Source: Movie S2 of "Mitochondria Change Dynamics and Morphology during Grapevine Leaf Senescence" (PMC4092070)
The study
The authors made grapevine plants (Vitis vinifera, 'Moscato giallo') that stably express GFP targeted to mitochondria (β-GFP). They examine mitochondria in leaves of different ages, in leaves treated with a cytokinin, and in cell cultures.

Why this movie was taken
It shows living tissue of an untreated leaf at senescent stage S2 (about 60 days old, roughly half of its chlorophyll lost) and is the counterpart of a movie of a mature green leaf. Green is β-GFP in mitochondria. The caption does not explain the red signal; in leaf tissue it is commonly chlorophyll autofluorescence, but the paper does not say so here. The text says mitochondrial movement was analysed in leaf epidermal tissue; the caption does not name the cell type in view. Single panel, confocal laser scanning, one frame every 1.6 s, 30 frames, about 48 s of real time; playback 12x. No clock or scale bar is visible in the frames supplied.

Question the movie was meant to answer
What do the mitochondria look like in a leaf at this stage, and how, if at all, do they move over time?

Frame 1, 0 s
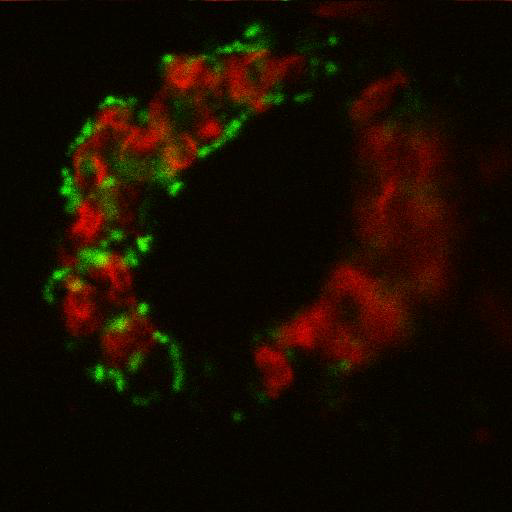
This leaf is dismantling its chloroplasts for nutrient recovery while its cells still need respiratory ATP, so the question is whether their mitochondria remain intact and mobile. In other plants, mitochondria are mostly small, separate organelles that divide, fuse and travel along actin filaments pulled by myosin XI, often pausing beside chloroplasts, with which they exchange metabolites. During leaf senescence they typically outlast the chloroplasts.

Here β-GFP marks discrete mitochondria, many of them dots or short rods. Some line up in chains along both edges of a curved band of cytoplasm, and a longer, thread-like one (or several end to end) arcs from its lower end. Others cluster between larger bodies that are probably chloroplasts, if the second signal is chlorophyll. Several of these look hollow or irregular, perhaps from starch or thylakoid loss, though a single optical section cannot tell.

The dark centre could be the vacuole of one cell, or the pore between two guard cells, the epidermal cells that normally carry prominent chloroplasts. The opposite arc is blurred, so its scarcity of mitochondria may only reflect focus. GFP remains largely confined to distinct organelles, so this population has not visibly broken down; movement cannot yet be judged.

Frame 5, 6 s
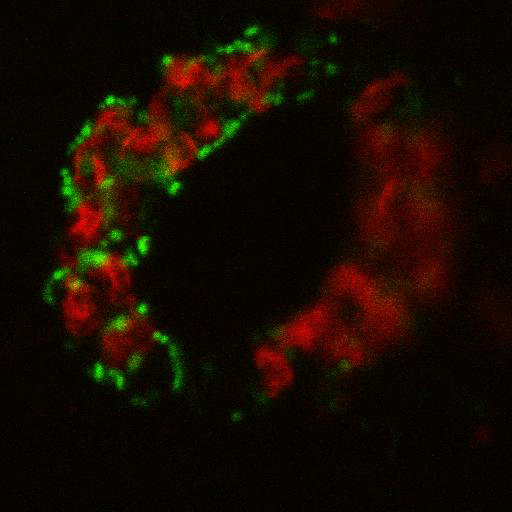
The mitochondria are essentially holding position. Over about 6 s, the chains along both edges of the cytoplasmic band, the clusters between the probable chloroplasts and the long thread all keep their places and neighbours. None visibly travels along the band, divides or fuses. A small group beside the dark centre goes from lobed to more compact, and a rod near the upper end of the band shifts by less than its own length. Such slight changes fit local jostling or tilting through the optical section better than directed transport.

In other plant cells, myosin-driven mitochondria often cover micrometres within seconds, so a run of that kind should have shown. Here they are probably tethered or paused beside the chloroplasts, which also stay put, or actomyosin transport is weak. Senescence could cause that, but so could a naturally quiet cell type or mounting stress. Immobility alone does not mean damage: β-GFP still marks discrete organelles, with no obvious loss of signal.

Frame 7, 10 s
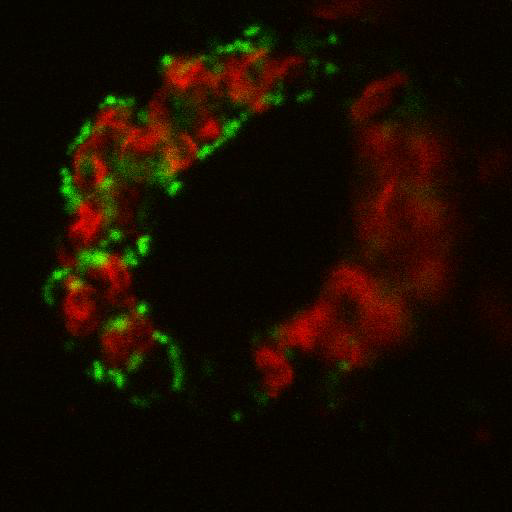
The mitochondria stay parked for another 4 s, so the stillness now spans about 10 s and looks less like a brief pause shared by chance. The chains, the clusters among the probable chloroplasts and even the isolated dots keep their positions, and none visibly divides or fuses.

The long thread is informative because it holds the same curve without sliding or whipping. It is probably held at several points, by the cytoskeleton or by confinement in a thin cytoplasmic layer against the vacuole or wall. Free organelles of this size should at least jitter, so weak motor activity alone may not explain the stillness; crowded or stiff cytoplasm could add to it.

A mitochondrion beside the dark centre changes outline slightly, but no more than frame-to-frame noise or a small tilt would produce. β-GFP remains in discrete organelles, with no sign of swelling or rupture.

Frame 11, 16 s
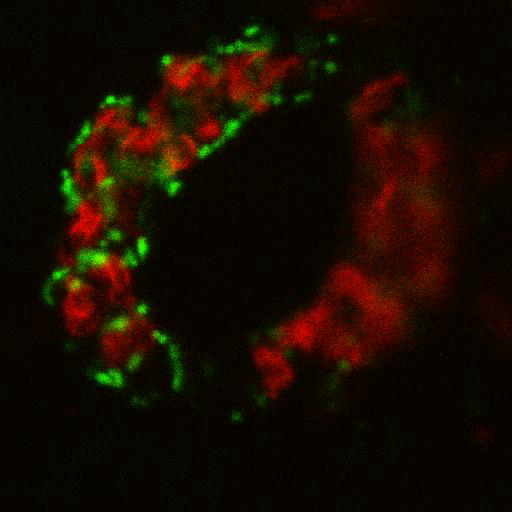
Two mitochondria at the lower end of the cytoplasmic band have come into contact, the first clear movement in this otherwise parked population. They begin as separate short rods standing side by side. By 13 s the outer one has tilted toward its neighbour, and by 14 s it lies on a slant with its inner end against it. At 16 s they still touch, but a shallow dip in β-GFP between them shows two bodies rather than one.

A pivot of about one organelle length within 2–3 s could come from a brief myosin pull on one end, or from thermal motion of a loosely held rod. Mitochondria in other plants often fuse after such contact, but these may only be touching or overlapping: both already carry β-GFP, so mixing of their contents cannot be seen.

The chains, the long thread and the probable chloroplasts still hold their places. My earlier idea of stiff cytoplasm therefore cannot apply everywhere; local tethering or crowding fits better.

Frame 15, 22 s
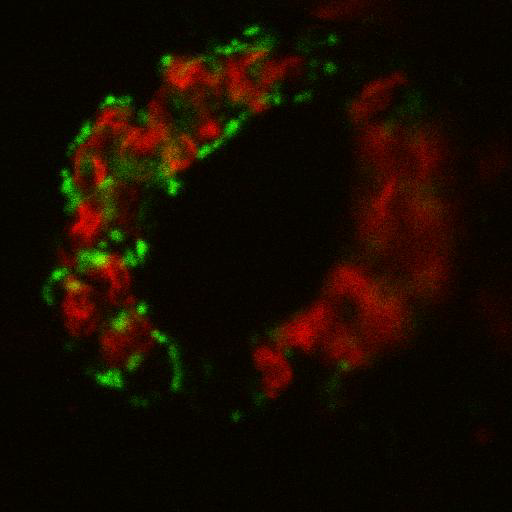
Mitochondria turn in place at several spots, so the pivot at the lower end of the band is not unique, yet none is carried along the cytoplasm. One lying over a lower chloroplast loses its slanted tail, rounds up by about 19–21 s and is drawing out again by 22 s along a steeper axis, roughly 45° from where it began. Its β-GFP hardly dims, so it is probably swinging about a held point, passing through an end-on view, rather than leaving the section. Beside the dark centre, another grows a faint tail toward its neighbour's base, by extending or tilting.

The two that met at the lower end are still together about 8 s after contact, and the dip between them has almost filled. In other plants, mitochondria can touch and part within seconds or stay merged. Lasting contact makes a passing collision less likely, but these could still be two tethered or crowded neighbours rather than a fused pair.

The chains, the isolated dots and the long thread hold their positions to 22 s. Thermal jostling of anchored or confined organelles, with little long-range myosin transport, is enough to explain this, though a single cell cannot show that senescence is the cause.

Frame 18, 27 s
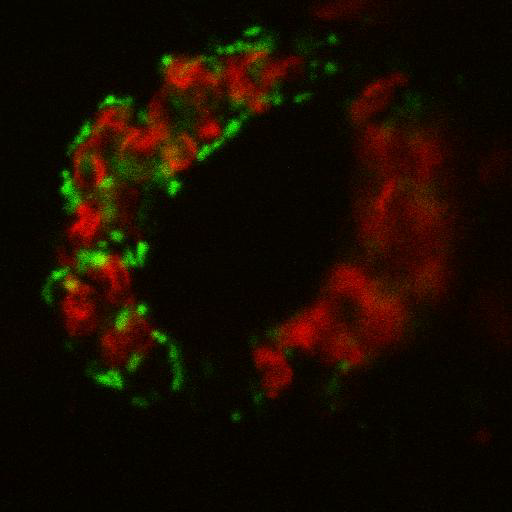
The mitochondria remain anchored, and what they do is turn and stretch in place. The one over the lower chloroplast that had rounded up is a full rod again by 24 s and stays so to 27 s, but it now points about 50° away from its original direction. It has therefore swung to a new orientation around a held point, which argues against lasting rounding or swelling and also against a simple return. Beside the dark centre, the mitochondrion that began to put out a tail has lengthened steadily until the tail reaches its neighbour's base by 27 s. Several frames show this growth, so it is no noise; tilting into the section or true extension could produce it.

The pair that met at the lower end is still together about 13 s after contact, which fits fusion or two organelles held side by side. The chains, long thread and probable chloroplasts have not moved along the cytoplasm.

Tethers or crowding that block travel but allow pivoting would explain this. In Arabidopsis mesophyll cells, mitochondria beside chloroplasts wiggle without needing actin (PMC7935954). Such turning therefore does not show working motors, but β-GFP still sits in compact, intact-looking organelles.

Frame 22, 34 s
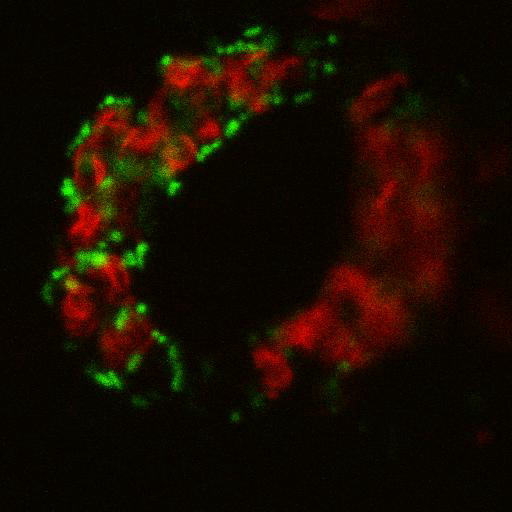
The mitochondria still do not travel, but connections and outlines change at three places. Along the vacuole- or pore-facing edge of the cytoplasmic band, two bodies that have been joined by a thin β-GFP bridge since the start begin to separate: the bridge fades from about 30 s and a dim gap is left by 34 s. On the opposite edge, a small knob persists until 32 s, then is drawn into its cluster by 34 s. The cluster's total β-GFP hardly changes, so folding back or pulling in fits better than loss from the section. Over an upper chloroplast, one limb of an arched, thread-like mitochondrion lifts off the curve between 30 and 34 s and straightens toward a neighbouring dot.

Fading of a narrow neck is what the end of a fission would look like, but two overlapping tips drawing apart, or a bridge leaving the section, would look the same. Shared β-GFP cannot separate these options, and neither partner moves away.

The pair that met at the lower end is still one body about 20 s after contact, now slimmer and straighter. That favours fusion or close alignment over a passing collision. The long thread and probable chloroplasts stay fixed, consistent with local tethering that leaves mitochondrial ends free to move.

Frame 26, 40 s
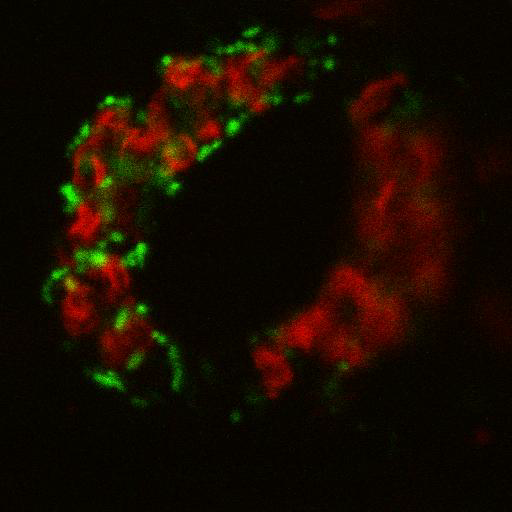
The mitochondria keep reshaping in place, still without travelling. On the outer edge of the cytoplasmic band, the cluster that lost its knob shortens further: its upper end draws down while its lower end stays put, leaving a slanted rod by 40 s. Its β-GFP total is nearly unchanged, so this looks like continued folding or shortening rather than swelling or loss. Beside the dark centre, the notch between two neighbours narrows from about 37 s as an arm of the dimmer one reaches the brighter one, which flexing, tilting or new fusion could explain.

An isolated mitochondrion at the upper tip of the band rises by less than half its width at about 35 s and holds that position to 40 s, looking brighter. It has probably moved closer to focus, as a loose tether would allow.

The gap along the inner edge deepens until about 40 s, which argues against a momentary flicker but still cannot distinguish fission from lost contact. The pair at the lower end stays joined about 26 s after contact. The long thread and probable chloroplasts hold their places, still consistent with anchored mitochondria whose ends can move.

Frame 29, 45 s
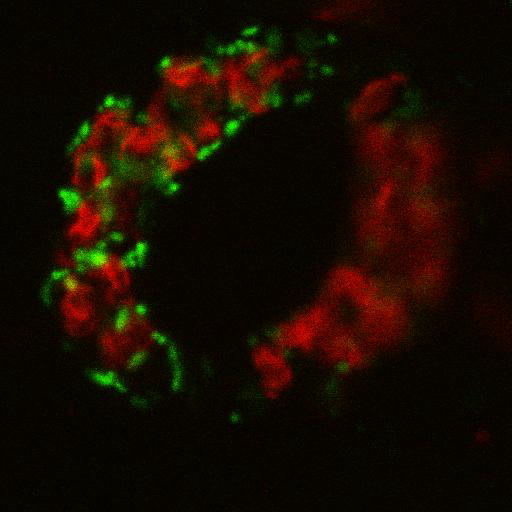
The mitochondria are still turning and flexing in place; one movement is undone while another continues in the same direction. The isolated mitochondrion at the upper tip of the band, raised since about 35 s, starts back at 43 s and by 45 s has dropped by roughly half its own length, slightly past its starting place. A step out and back fits thermal motion within a loose tether better than a myosin-driven run.

The cluster on the outer edge does not return to its earlier shape. Its upper end keeps drawing down, so by 43–45 s the slanted rod is a short, blunt wedge, about half as long as the cluster was before its knob was drawn in. With β-GFP conserved, this is probably folding or stacking of neighbours. Beside the dark centre, a small opening shows between the tail and the arm that link the two neighbours, but the arm still joins them, so they have not come apart.

The pair at the lower end remains joined about 31 s after contact, now thicker at one end with a thin tail, so fusion remains possible but unproven. The long thread and probable chloroplasts stay fixed. Over 45 s, this cell shows intact-looking mitochondria without visible long-range transport; whether senescence is responsible needs the green-leaf comparison.

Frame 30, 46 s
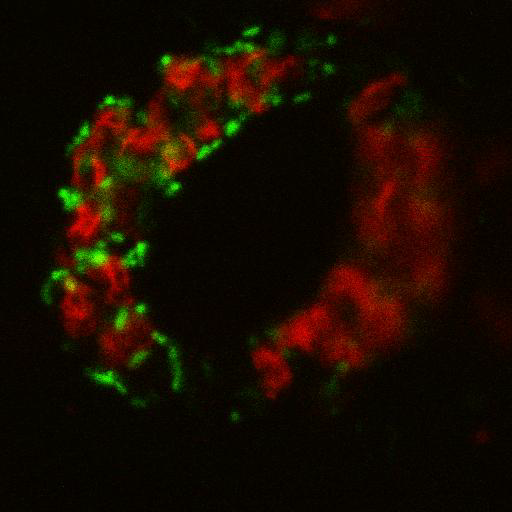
The mitochondria end the movie much as they began, anchored in place and intact-looking, with no visible travel in the last 1.6 s. On the outer edge of the cytoplasmic band, the wedge-shaped cluster looks more notched, as neighbours packed together might. On the inner edge, the longer body below the gap keeps the faint waist it has shown for many seconds. The waist has not deepened, so nothing indicates a further division; it could equally be two rods lying end to end. The mitochondrion at the upper tip is back close to where it started, which fits a loose tether rather than the beginning of a run.

The pair at the lower end is still joined about 32 s after contact, and the long thread and probable chloroplasts hold their places. Over 46 s, pivoting and contact changes without transport fit loose tethering or crowding, with weak or absent myosin-driven movement. β-GFP stays in discrete organelles, which argues against gross mitochondrial breakdown but does not measure respiration. Whether senescence causes the stillness remains open without the green-leaf comparison.

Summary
Plant mitochondria normally travel on actin, pulled by myosin XI, and pause, divide and fuse along the way. In this half-yellowed leaf, β-GFP marks separate dots and short rods, with one long thread (or several end to end), crowded around and between probable chloroplasts. From 0 to 46 s they stay at their stations, and no long-range run appears.

Motion is local. Two rods at the lower end of the cytoplasmic band meet at 13–16 s and stay joined to 46 s. A mitochondrion over a lower chloroplast swings about 50° at 19–24 s and keeps its new direction. Two bodies on the inner edge, linked by a thin bridge from the start, separate from about 30 s and remain so. An outer-edge cluster draws in its knob by 34 s and shortens to about half its length by 45 s, with its β-GFP conserved. An isolated mitochondrion at the upper tip is displaced at 35–42 s and is back near its starting place by 46 s.

Tethers or crowding that spare free ends, with weak motor transport, probably explain this.

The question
The movie answers largely. Form is clear in the sharp part of this section: discrete, mostly punctate or rod-shaped mitochondria, plus the thread, without gross swelling or GFP dispersal (0 and 46 s). They rock, pivot and change contacts, but none visibly travels along the cytoplasm. The fixed thread and chains at 0, 10, 27, 40 and 46 s show this; the joined pair (10 versus 27 s) and the parted bodies (27 versus 40 s) show local movement.

The mature green leaf (Movie S1) contains a similar ring of chloroplasts. There, mitochondria in the surrounding cells run along tracks, and those in the ring rearrange more than here: after about 13 s the pattern correlates with itself at about 0.54 in the ring, against 0.83 in the sharp arc of this cell. Greater stillness in the senescent leaf is therefore a real difference between these two recordings. Age is a plausible cause but not an established one: this is one recording per stage, the cell type is not stated, and almost no surrounding cells are in focus here. Runs between sections would be missed, the opposite arc is too blurred to judge, and β-GFP does not report respiration.

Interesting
1. *Joining and parting.* One pair stays joined for over 30 s and another loses its bridge. These may be fusion and fission, or contacts made and lost; I am confident of the contacts, not of the membrane events. Photoactivating a matrix GFP in one partner would show whether contents mix. The same method before a separation would help distinguish fission from lost contact.

2. *Pivoting without travel.* The upper-tip mitochondrion leaves and returns while the thread keeps its curve. This suggests elastic tethers or local cages; moderate confidence. In Arabidopsis mesophyll cells, directional runs need actin, but wiggling beside chloroplasts persists without it (PMC7935954), so loss of actomyosin transport alone could leave motion like this. Faster 3D tracking would measure confinement, and latrunculin in mature green leaves would test whether it reproduces the stillness in matched cell types.

3. *Hollow-looking probable chloroplasts.* Several have a dim interior that persists throughout, with mitochondria closely beside them, whereas those in the mature leaf look rounder and more solid. Thylakoid loss, cup-like folding or starch could produce this; starch is less likely if grapevine resembles Arabidopsis, whose starch bodies disappear during senescence (PMC6508775). The shape is fairly clear, the cause uncertain. Spectral imaging would confirm chlorophyll; z-stacks, starch staining and electron microscopy would separate the causes and show whether mitochondria truly contact the envelope.

